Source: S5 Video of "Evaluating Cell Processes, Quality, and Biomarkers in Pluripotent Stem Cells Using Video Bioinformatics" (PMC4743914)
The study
The authors build software (StemCellQC) that measures features of human embryonic stem cell (H9) colonies in phase-contrast time-lapse videos. Colonies on Matrigel, in plain medium or with sidestream cigarette smoke solution, were filmed for 48 h; experts sorted them as healthy, unhealthy or dying by the end.

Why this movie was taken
It illustrates one feature, the bright-to-total area ratio, on a representative colony from the unhealthy group (this colony's treatment is not stated). Single panel, 10x phase contrast, no stain or label. The white patches are a software overlay, not fluorescence: they mark pixels inside the segmented colony that are 3 to 6 standard deviations brighter than its mean, a range chosen to represent dead cells. The cutoff depends on each frame's colony intensities. No clock or scale bar is printed; the study's recordings had 410 frames over 48 h (about 7 min apart), but whether this file covers all of that is unsure.

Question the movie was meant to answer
How much of the colony is marked as bright, where, and does this change over time?

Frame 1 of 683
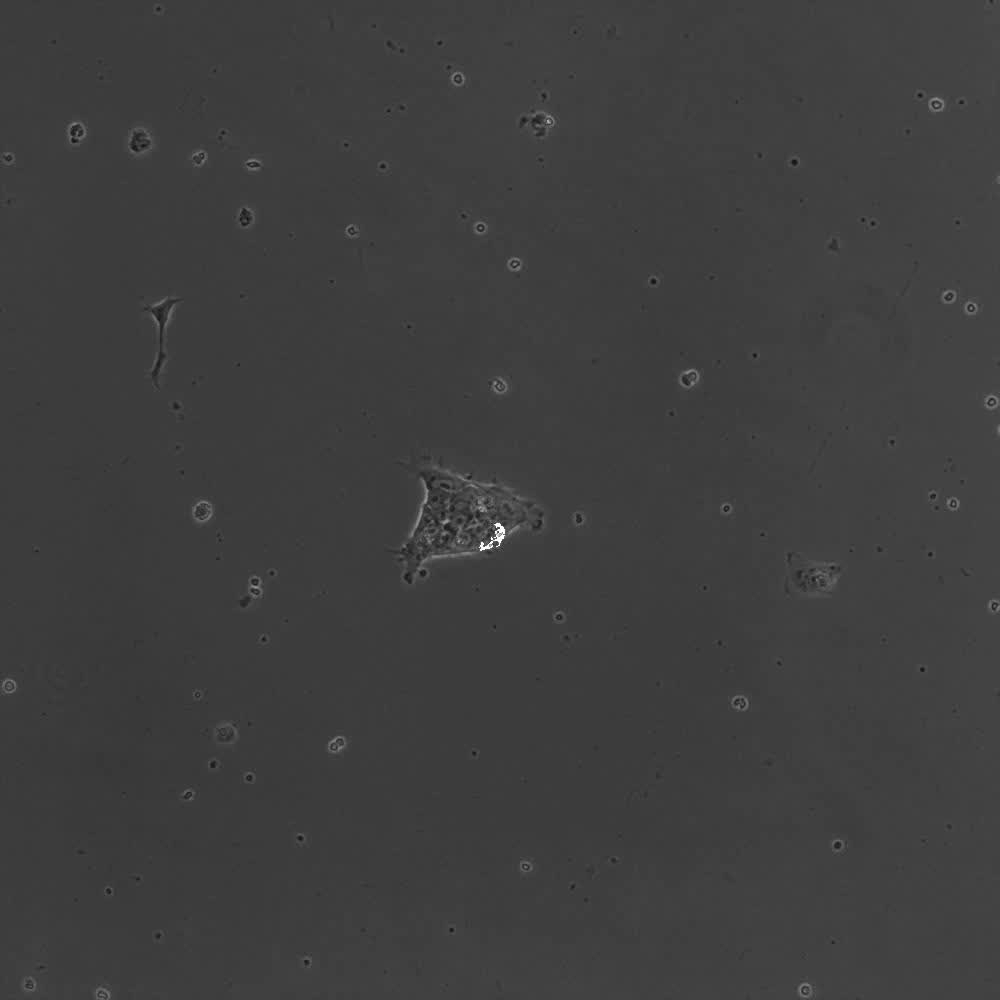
The colony is a small, attached island of H9 human embryonic stem cells, held together by cell-cell contacts and anchored to Matrigel. In other work, these cells depend on E-cadherin junctions and on integrin binding to laminin-rich matrix for survival; cells that lose their neighbours often over-contract their actomyosin, bleb and undergo apoptosis, although blebbing in them can also be myosin-driven, reversible and non-apoptotic (PMC6414319). Dying cells round up and loosen from the sheet, and their thicker, curved bodies turn phase-bright. The bright-area measure uses that change as a proxy for death, although mitotic rounding or a thick colony edge can also brighten.

At the start, the colony is spread and mostly intact. Its cells are packed closely enough that individual borders are hard to follow, and its inwardly curved sides stretch between pointed, protruding corners, which suggests contractile tension between adhesion sites. The marked signal covers only about 2% of the colony, in one crescent at the margin near one corner, so probably one or a few rounded or dying cells lie there. Nearby, an elongated spindle-shaped cell and a small flat cell or cluster are also attached, while scattered round bodies are probably unattached or dead cells and fragments left from plating. Because they lie outside the segmented colony, they do not count toward its ratio.

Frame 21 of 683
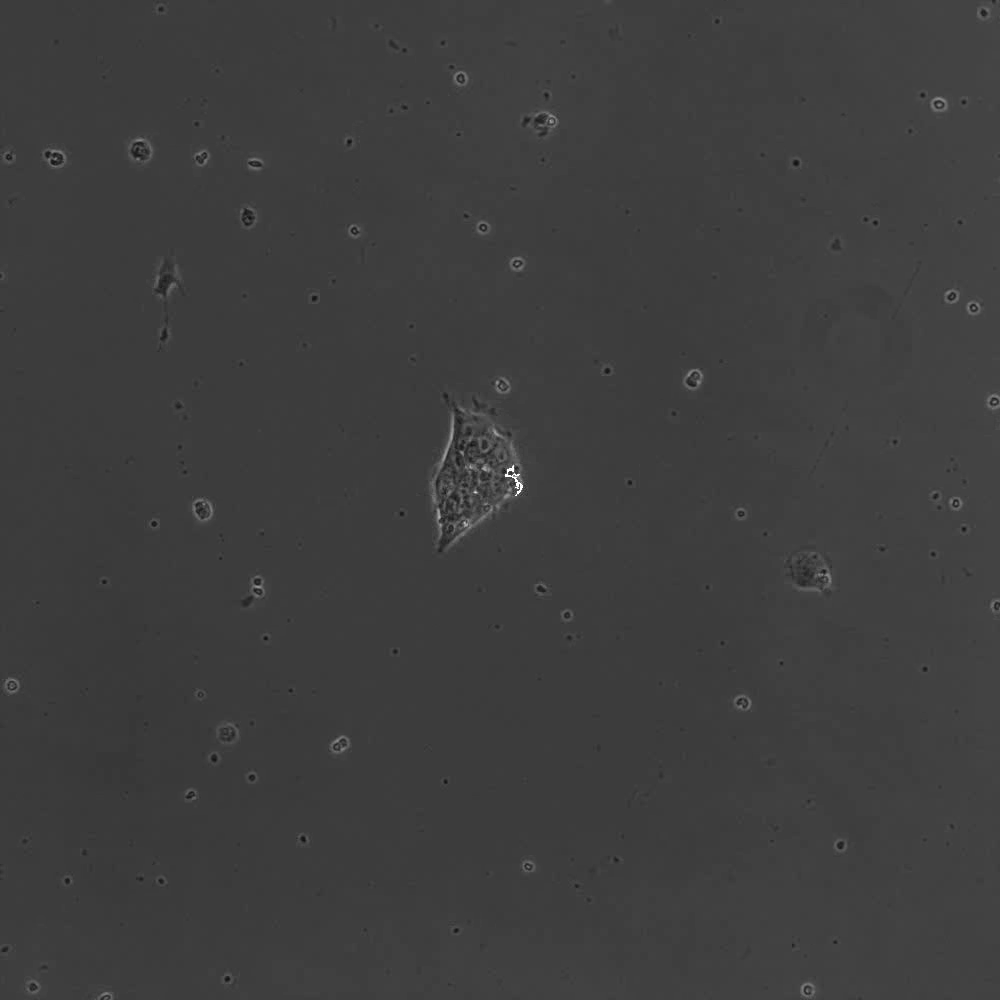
The colony behaves as one motile, contractile sheet. It pulls in its pointed corners and rounds up, then sends out new protrusions elsewhere, ending as an elongated body with a ruffled, spiky front and a single tapered rear. Its cells stay together through this reshaping, so their junctions are probably transmitting actomyosin tension across the group while Rac-driven protrusion and adhesion turnover shift the corners. The whole colony has moved modestly toward its new front. Isolated neighbours are active too: the spindle cell shortens and advances with a thin trailing process, and the small flat cell or cluster re-spreads into a rounder shape.

The marked area stays small and does not build up. It alternates between a compact clump on one flank and thin strips along a straightened margin, which fit a taut, thickened edge better than dead cells. My earlier reading of the crescent as rounded or dying cells was therefore too confident; a persistent bright cell may contribute, but no clear death or shedding is visible.

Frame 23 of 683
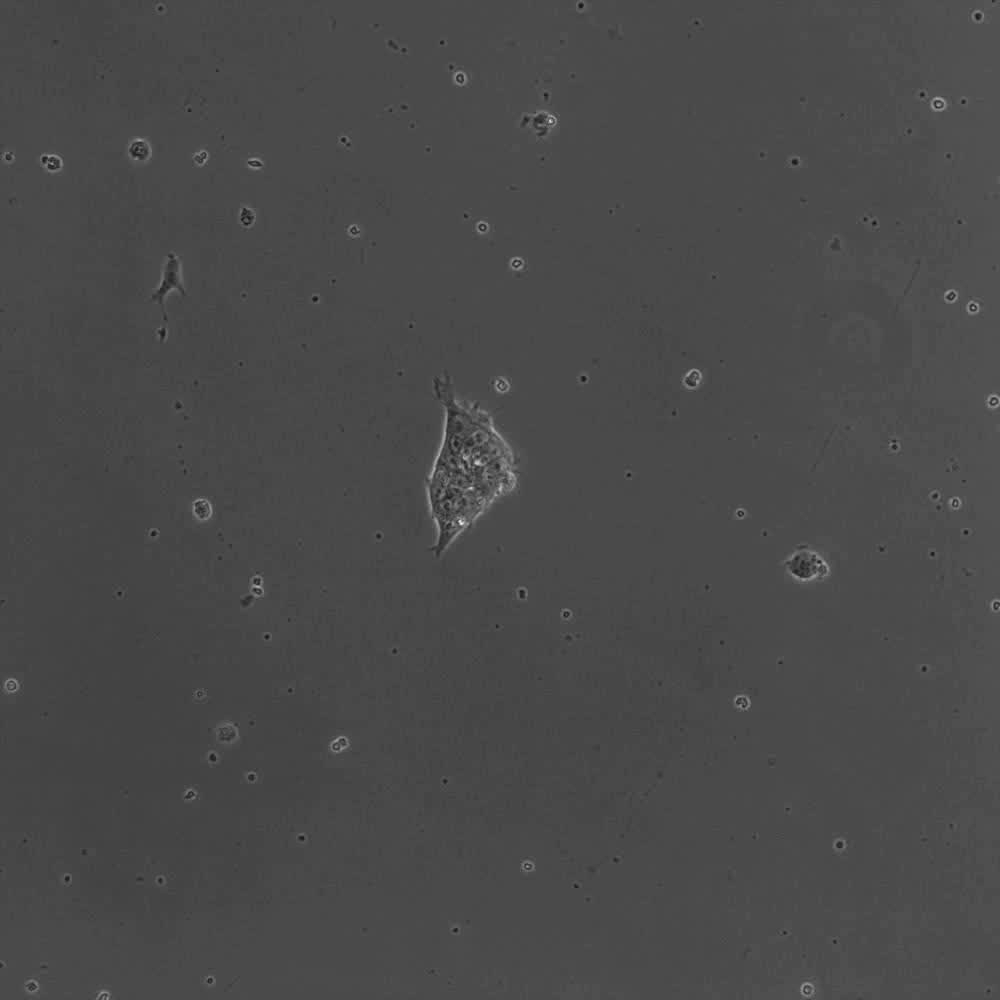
The colony keeps extending its front while staying anchored at its tapered rear, so it becomes longer under tension. The leading corner grows into a small ruffled, finger-like fan, probably built by branched actin behind new matrix adhesions. The long sides stay smooth and taut, consistent with actomyosin pulling between anchored ends.

No pixels are marked now, yet the colony has not become healthier: a rounded, phase-bright bulge remains on the flank where the clump was marked, and bright spots persist inside and near the rear. The whole image is also brighter, so the frame-dependent cutoff or segmentation probably changed. The bulge gives the clump, unlike the thin edge strips, a plausible rounded-cell source, but it could be blebbing, dividing or dying.

The isolated flat cell or cluster reverses its spreading, contracting into a compact body with bleb-like bumps on one side. Probably its contractility has outweighed its adhesion; death is not established. The spindle cell stays attached, with a smoother body and a thin trailing process.

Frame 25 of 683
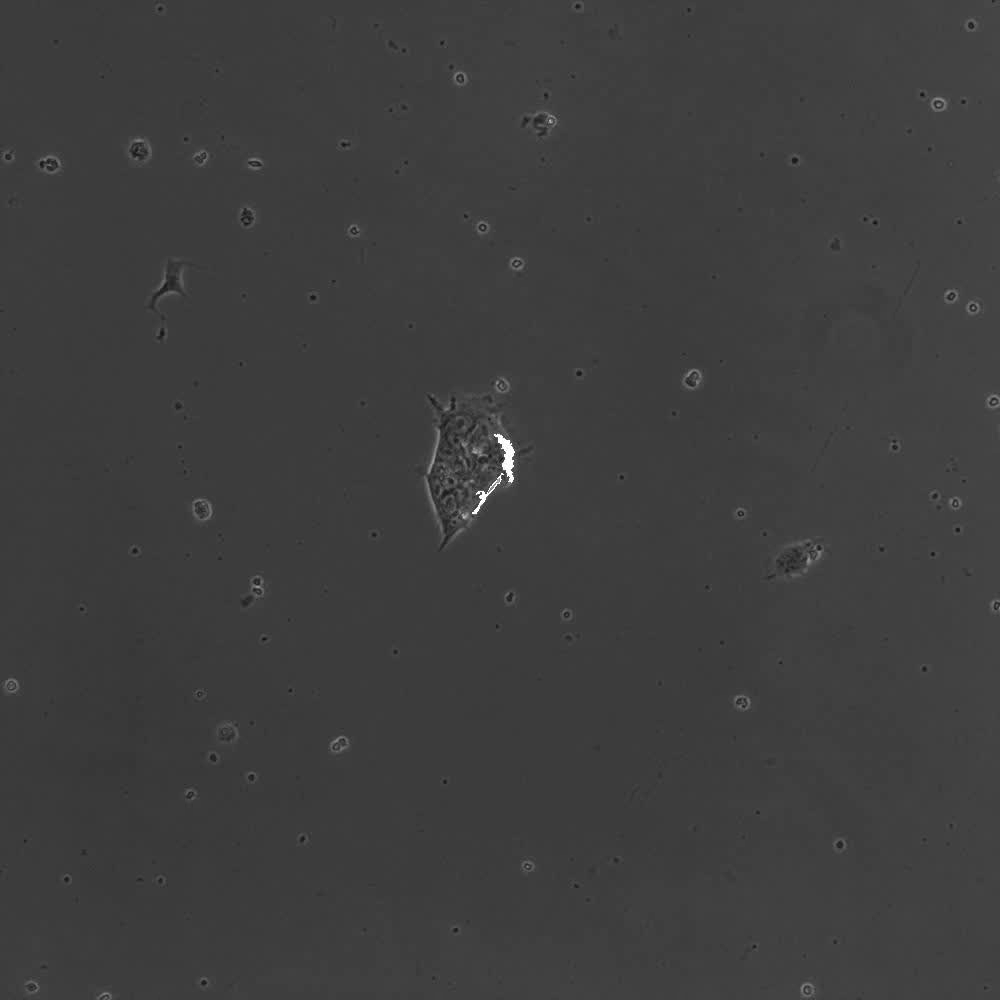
The colony trades its narrow leading finger for a broader front, probably because that corner's adhesions failed to hold against contraction while actin-driven protrusion continued beside it. The finger collapses into a few spikes, a thin ruffled sheet spreads next to it toward a small round body without yet reaching it, and the colony shortens from front to rear. The rear stays anchored but narrows to a sharp tip, and the opposite flank remains taut. The sheet stays joined throughout.

The marked area returns to about 5%, as a thick band on the flank around the former bulge plus a thin line along the margin toward the rear. It returns as the image darkens again, supporting a cutoff or segmentation change behind its absence. A thick or rounded cell may underlie the band, but no cell is visibly shed.

The isolated compact cell or cluster re-spreads, with tapered ends and bumps persisting at one end, so its contraction was reversible and not terminal. The spindle cell sends out a long, thin new process.

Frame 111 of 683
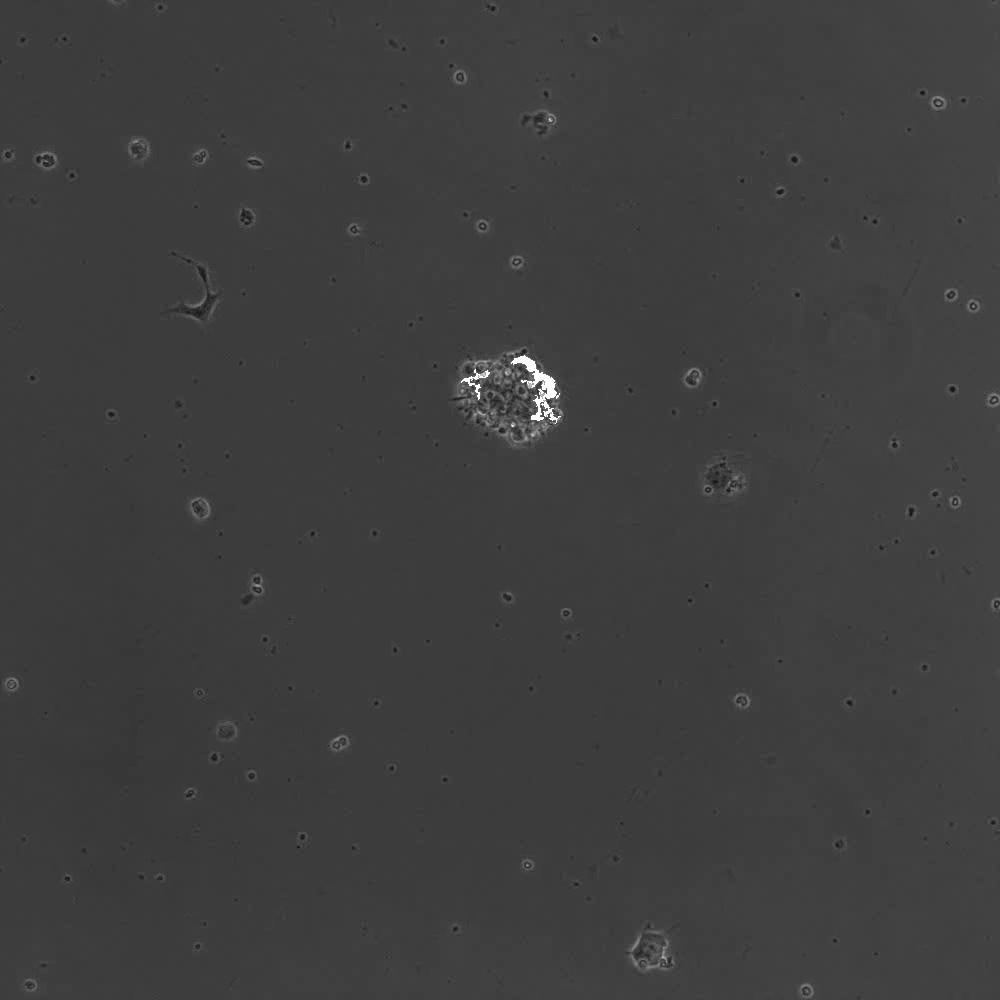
The colony loses its spread, anchored form and becomes a compact, thicker cluster, probably because actomyosin contraction has overcome matrix adhesion. The tapered rear releases early, and the body moves toward its former front. It briefly elongates again, rounds up, becomes partly two-lobed and then re-compacts, so it is still active and cohesive. Thin spikes around the rim, probably filopodia or retraction fibres, come and go, while rounded cells or blebs come to cover the margin.

The marked area spreads around much of the rim, peaks midway, then shrinks to patches on two sides, still larger than at the start. This fits rounding and thickening, perhaps with some death, but the later drop is not recovery: many unmarked round bumps remain. The small round body at the old front probably joined the colony as it advanced, so some bumps may be captured debris.

The isolated cluster rounds, re-spreads and migrates toward the colony, carrying round bodies at its edge. The spindle cell stretches into a curved shape, and another attached cell or cluster crawls into the field.

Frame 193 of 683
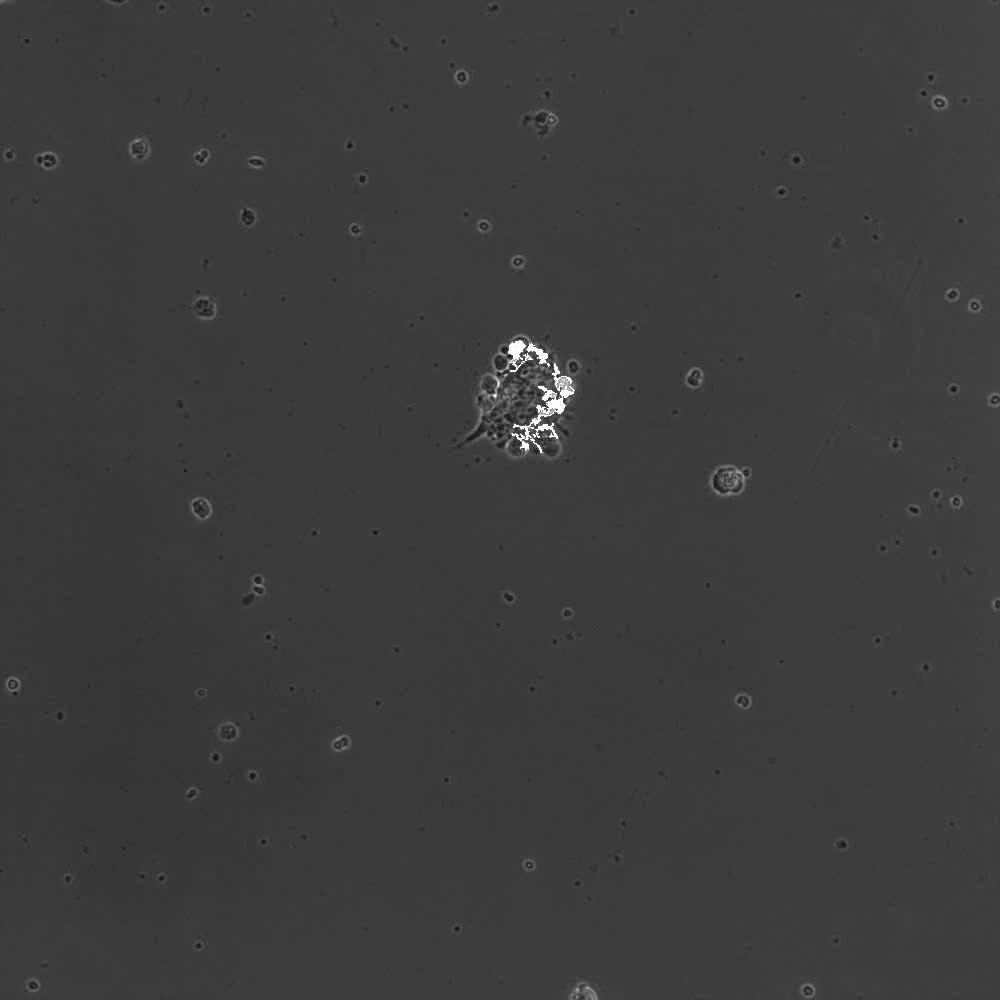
The colony loosens at its margin while its core stays joined and active, probably because contractile, blebbing rim cells pull against their junctions. Large round cells or blebs swell from the rim, and an elongated, bright cell stands out from one flank and then draws in. In other work, blebbing in these cells can be myosin-driven and non-apoptotic (PMC6414319), so it does not prove death. A small clump of round bodies slides off one flank and sits apart, staying in place; later the colony sends a thin margin back to it and takes it up again, so this detachment was reversible. The colony narrows, re-extends with spikes in several directions, then settles around one tapered process with a footprint about a quarter larger than before, so adhesion and protrusion persist.

The marked area first forms a nearly complete ring, reaching about a fifth of the colony, then breaks into patches along the rim and ends near one eighth, little more than at the start. Much of it follows bright halos where round bodies meet the core, while several round bodies stay unmarked, so it tracks rim rounding better than it counts dead cells.

The spindle cell retracts early into a granular ball, leaving thin strands on the matrix, and does not re-spread, so it has probably died. The isolated cluster spreads thin, then rounds late; its earlier rounding was reversible. The other attached cell or cluster crawls nearly out of the field.

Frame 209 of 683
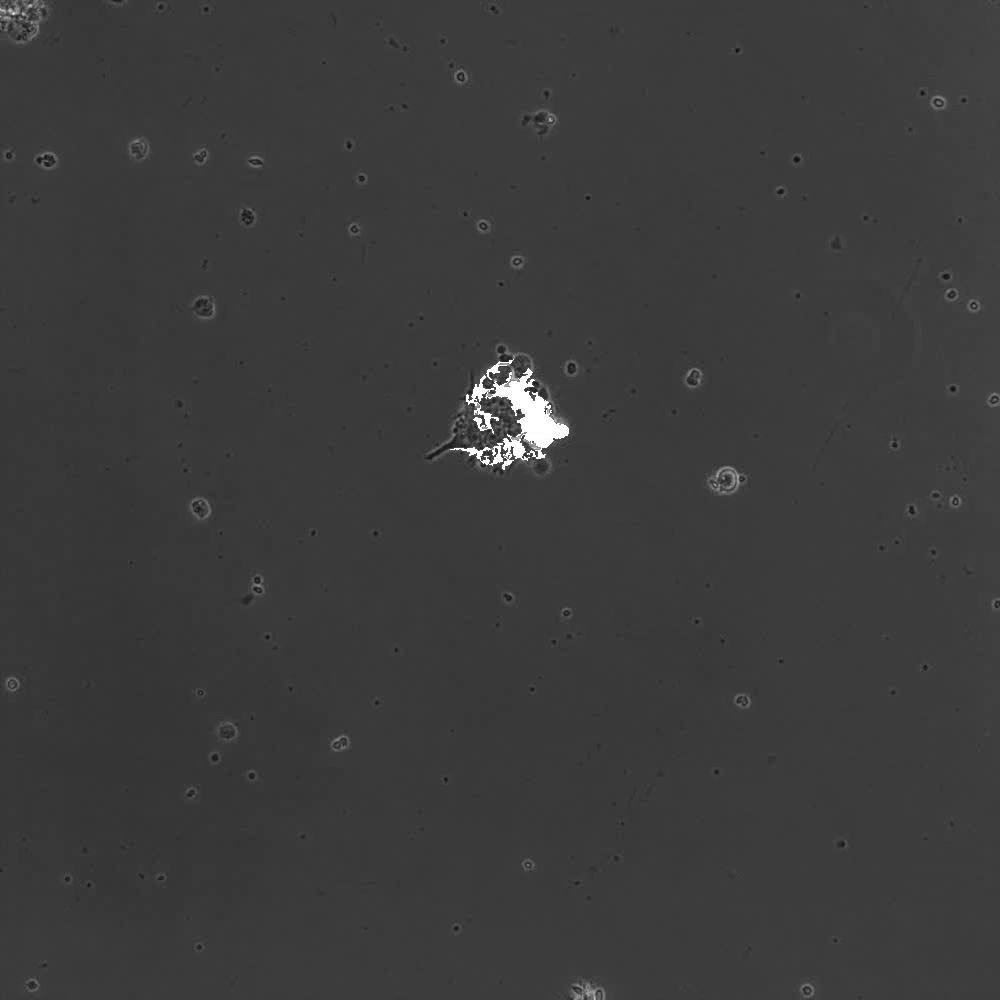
The colony becomes polarised: the side with the tapered process keeps gripping the matrix while the opposite flank rounds and piles up. On the gripping side the process lengthens and its base broadens, and a second spike appears with a taut, curved edge between them, so adhesion and actomyosin tension still work there; the process then shortens and thickens. As the far side draws in, it leaves behind a small round body that had sat against it, either a shed cell or debris.

The marked area first dips to under a tenth of the colony, in small rim patches, then rises unevenly: it doubles, slips back, and jumps at the very end to just under a third, as one mass over that far flank reaching into the core. A rounded bright cell at that flank is marked throughout and probably reflects real thickening. The final jump is another matter: some tissue it covers was not especially bright just before, so a lower cutoff or filled-in outline may add to it, and it cannot be read as dying cells.

The isolated cluster elongates and rounds again without re-spreading, so it is still active but weakly attached. Another granular cluster enters at the edge of the field.

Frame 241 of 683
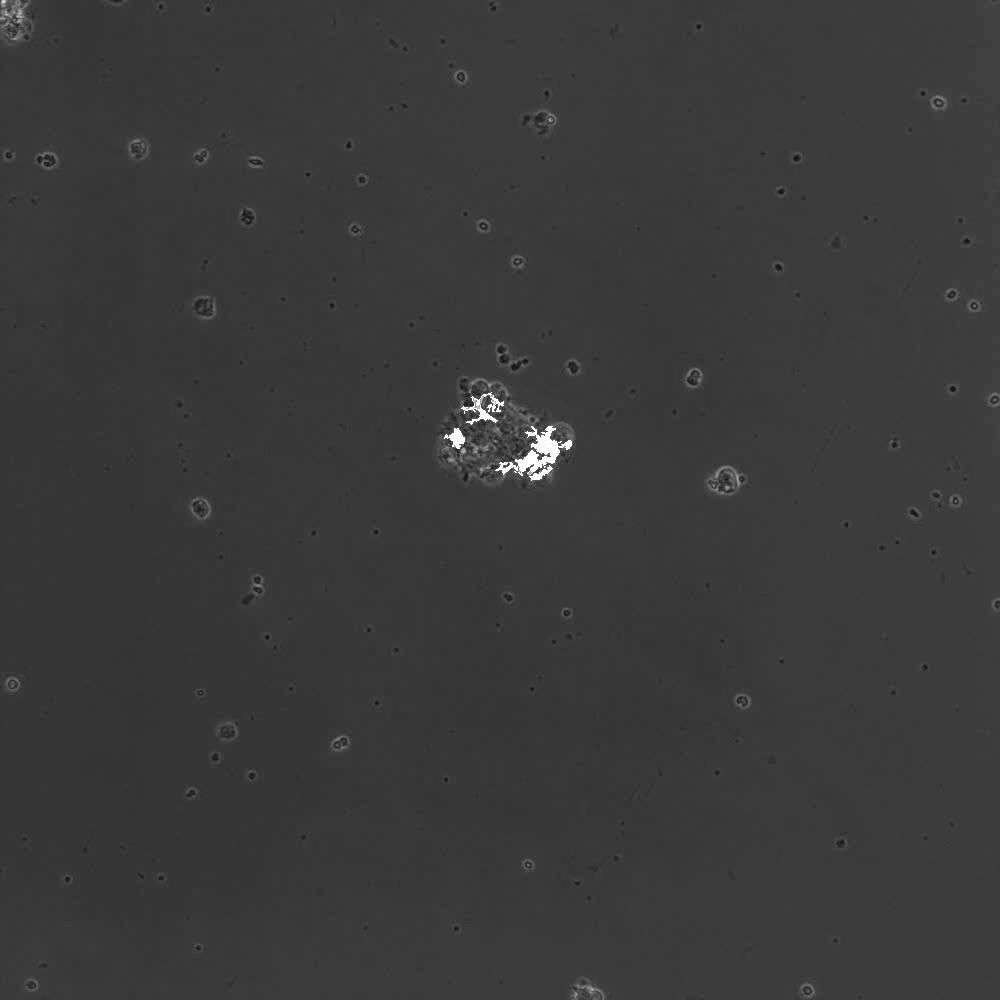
The colony briefly re-grips the matrix on several sides, then lets go and compacts again, so contraction still outpaces lasting adhesion. Its tapered process forks, and thin spikes extend from the opposite flank and base. All then shorten, leaving a blunt, oval cluster. Its core stays joined, but round bodies crowd one margin, and a large sphere stands out from the far flank beside a brightly marked cell and persists. Granular contents are visible inside it, so it is more probably a rounded cell squeezed out of the sheet than an empty bleb. As the colony draws away, it leaves several small round bodies behind, probably shed cells or fragments.

The marked area falls at once from just under a third to about a tenth, uncovering granular, cohesive tissue, then stays near that level and ends at about 15% in three patches, the largest beside the sphere. Dead cells would not disappear so fast without visible shedding, and the colony's footprint barely changes during the fall, so a shift in the cutoff or outline fits better than either death or a sudden loss of thickness. The sphere itself is only partly marked, and only at times.

The isolated cluster changes shape slightly without re-spreading.

